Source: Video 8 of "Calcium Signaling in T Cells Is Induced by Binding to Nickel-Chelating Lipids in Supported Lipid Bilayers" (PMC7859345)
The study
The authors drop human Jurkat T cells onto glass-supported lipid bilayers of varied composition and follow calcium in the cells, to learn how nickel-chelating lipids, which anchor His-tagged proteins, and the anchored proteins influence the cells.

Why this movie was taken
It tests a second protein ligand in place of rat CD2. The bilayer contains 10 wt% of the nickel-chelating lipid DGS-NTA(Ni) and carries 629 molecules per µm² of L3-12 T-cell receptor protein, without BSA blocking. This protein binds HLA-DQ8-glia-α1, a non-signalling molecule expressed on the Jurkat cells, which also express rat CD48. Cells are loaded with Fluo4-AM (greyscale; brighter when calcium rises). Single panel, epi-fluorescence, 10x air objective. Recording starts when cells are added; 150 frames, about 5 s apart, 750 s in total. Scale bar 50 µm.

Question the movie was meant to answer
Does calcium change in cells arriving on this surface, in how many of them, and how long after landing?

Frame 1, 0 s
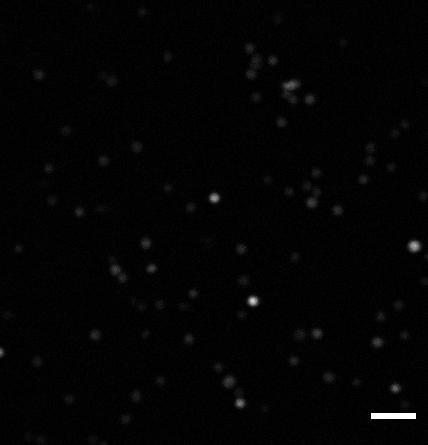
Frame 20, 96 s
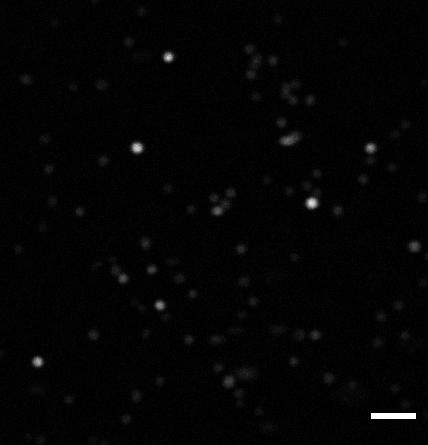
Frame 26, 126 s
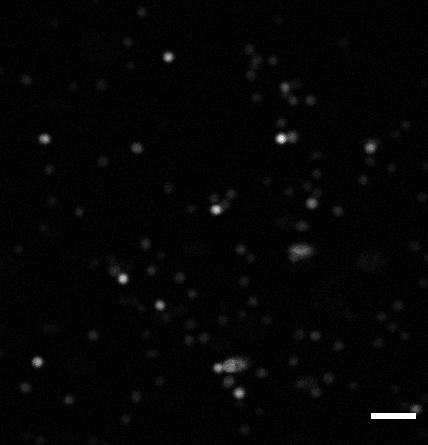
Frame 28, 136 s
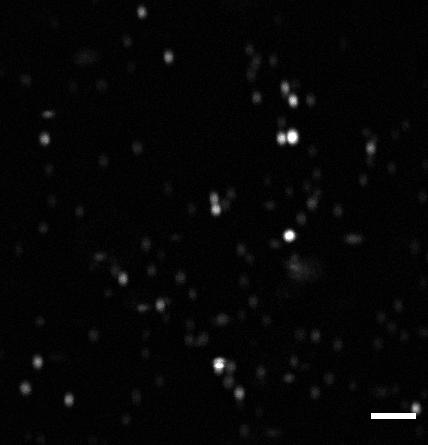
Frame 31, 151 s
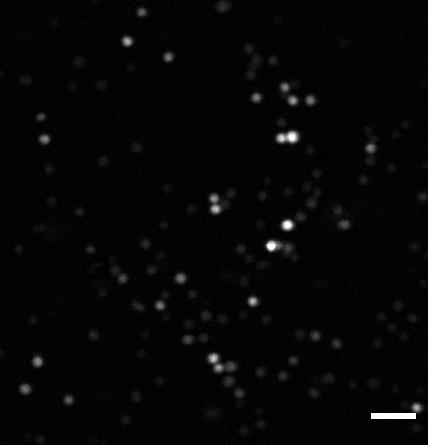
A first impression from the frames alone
The chance of responding falls during the recording, even for newly landed cells. About half of the cells arriving in the first 150 s respond. My earlier tracking gives about a fifth of those arriving at 150-300 s (within 150 s of landing) and under a tenth after 300 s. The sheets agree: raised cells are common at 136-257 s, then only a handful are bright among a much denser dim field. A fixed surface acting on identical cells would give every arrival the same initial chance. Time in contact cannot be the whole cause because new arrivals are affected too. Candidate causes are ageing of suspended cells, later settling of less responsive cells, crowding, and a surface that becomes occupied by protein shed from cells or carried in the medium, which would mimic BSA blocking. The background does not mention this decline, and it would bias any single 'responding fraction'.

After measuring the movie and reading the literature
Later-landing T cells respond less often
In this recording 19 of 52 cells that settled early, but only 6 of 110 that settled late, showed a calcium response within the same contact time; a milder fall on the antibody control suggests that part of the effect is not specific to the nickel surface, and the cause is untested.

The tests that would name a cause could not be run: fresh cells on a used bilayer, aged cells on a fresh one, and added calcium. What follows is a measured fall and an untested cause.

Cells settle over the whole twelve minutes, so each arrival is a fresh test of the surface. Within 151 s of landing, 19 of 52 cells arriving at 5-150 s responded, then 14 of 111, 8 of 103 and 6 of 110 in the following periods. A stricter set, limited to previously empty spots and corrected for lost tracks, gives 0.38, 0.12, 0.07 and 0.07. Other thresholds show the same fall, and real responses implanted on late cells were recovered 25 of 25 times. The drop is mostly before 300 s. It is not simply 'earlier is better': cells present at frame 1 did no better than the 76-151 s arrivals.

The fall recurs in all four other movies with enough responders: ligand-free 10% nickel lipid (0.27 to 0.01), 5% (0.18 to 0.02), nickel lipid with CD2 (0.22 to 0.08) and OKT3 glass (0.89 to 0.66). Each 100 s of later landing multiplies the odds of responding by 0.61 here and 0.77 on OKT3, both intervals below one. BSA-blocked movies 7 and 9 respond too rarely to test.

OKT3 glass has no nickel lipid, so blocking of nickel is unlikely to be the whole cause. I favour, at about 40%, a gradual loss of responsiveness of the cells or medium that a weak stimulus exposes more. The listed buffer has no calcium, so store loss is possible. Several results speak against this. On the CD2 surface, cells attached for longer keep responding to the end and 250 s incidence holds at 0.46, 0.33, 0.43. Response size does not fall in movie 3. OKT3 cells landing at 400-500 s still reach 0.71. Less responsive cells settling last would fit these better, but late cells are not dimmer or narrower.

Steeper slopes on the two ligand-free nickel bilayers leave room for added passivation, but Movie 8 and movie 6 do not separate from OKT3. Each surface is one movie, perhaps from different days.

The paper gives one fraction per experiment from the first 150 cells; I found no analysis by landing time. My first-150 count for this file is 0.35 against its 0.52, unexplained, although OKT3 matches at 0.89. The use is modest: a fraction depends on which arrivals are counted.

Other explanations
(1) Nickel surface occupied by shed or carried-over protein, mimicking BSA: about 25%. For: steeper than OKT3 on both ligand-free Ni bilayers (log-odds slope difference -0.46 [-0.75,-0.25] movie 3; -0.35 [-0.84,-0.03] movie 2); BSA lowers signalling (paper). Against: not resolved in Movie 8 (-0.23 [-0.64,0.06]) or movie 6 (-0.10 [-0.33,0.23]); OKT3 falls too; cells were washed; ~100,000 NTA lipids per um2 must be covered (paper). Surface occupancy was not measured.
(2) Less responsive cells settle last: about 20%. For: predicts a landing-cohort effect on every surface and lets attached cells stay competent, as in movie 6. Against: brightness and width barely change, but width at 10x is insensitive; frame-1 cells were not the best responders.
(3) Crowding: about 10%. Against: neighbour number adds nothing once landing time is included (main -0.23 [-0.74,0.14] per SD; movie 3 0.11 [-0.31,0.49]). For: in main's last cohort 6/59 responded in the upper half and 0/51 in the lower half; movie 3 shows the reverse (1/55, 6/61). Whole-well density not tested.
(4) Tracking, threshold, censoring or detection artefact: under 5%.

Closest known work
Nearest: PMC7859345 (source, opened): same movies and response rule; BSA blocking lowers the fraction; no analysis by arrival time. What is left as new is only the split by landing time and its milder counterpart on OKT3. PMC4643230 (CalQuo, opened, passages read): Jurkats landing on OKT3/anti-CD28 glass, fraction and landing-to-trigger interval; the passages returned do not split by landing time. PMC7820804 (soft bilayers, opened, passages read): CD48 Jurkats on Ni-NTA bilayers with rCD2, OKT3 responsiveness check; no landing-cohort effect in those passages. PMC7612485 (search abstract only, a check, not opened): stimulus strength sets the rate of single-cell responses. Loss of responsiveness during an assay is ordinary in kind (general knowledge). Search was limited to titles and abstracts in PubMed Central.

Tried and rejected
Drift and repeated frames: none found. Thresholds 1.8x, 2.5x, 4x: same fall. Removing restarts, occupied sites and immediate responders: same fall, though this discarded 63 tracks in main and 232 of 860 in movie 3. Detection loss in crowds: implants recovered 25/25. Neighbour crowding: no detectable effect. Dimmer or narrower late cells: not seen. Cell number as one common cause: movie 6 at 150-280 cells holds its 250 s response while main at 138-261 and movie 2 at 117-346 have already fallen. Video_5 refused. First strict run gave no output, rerun as checks.

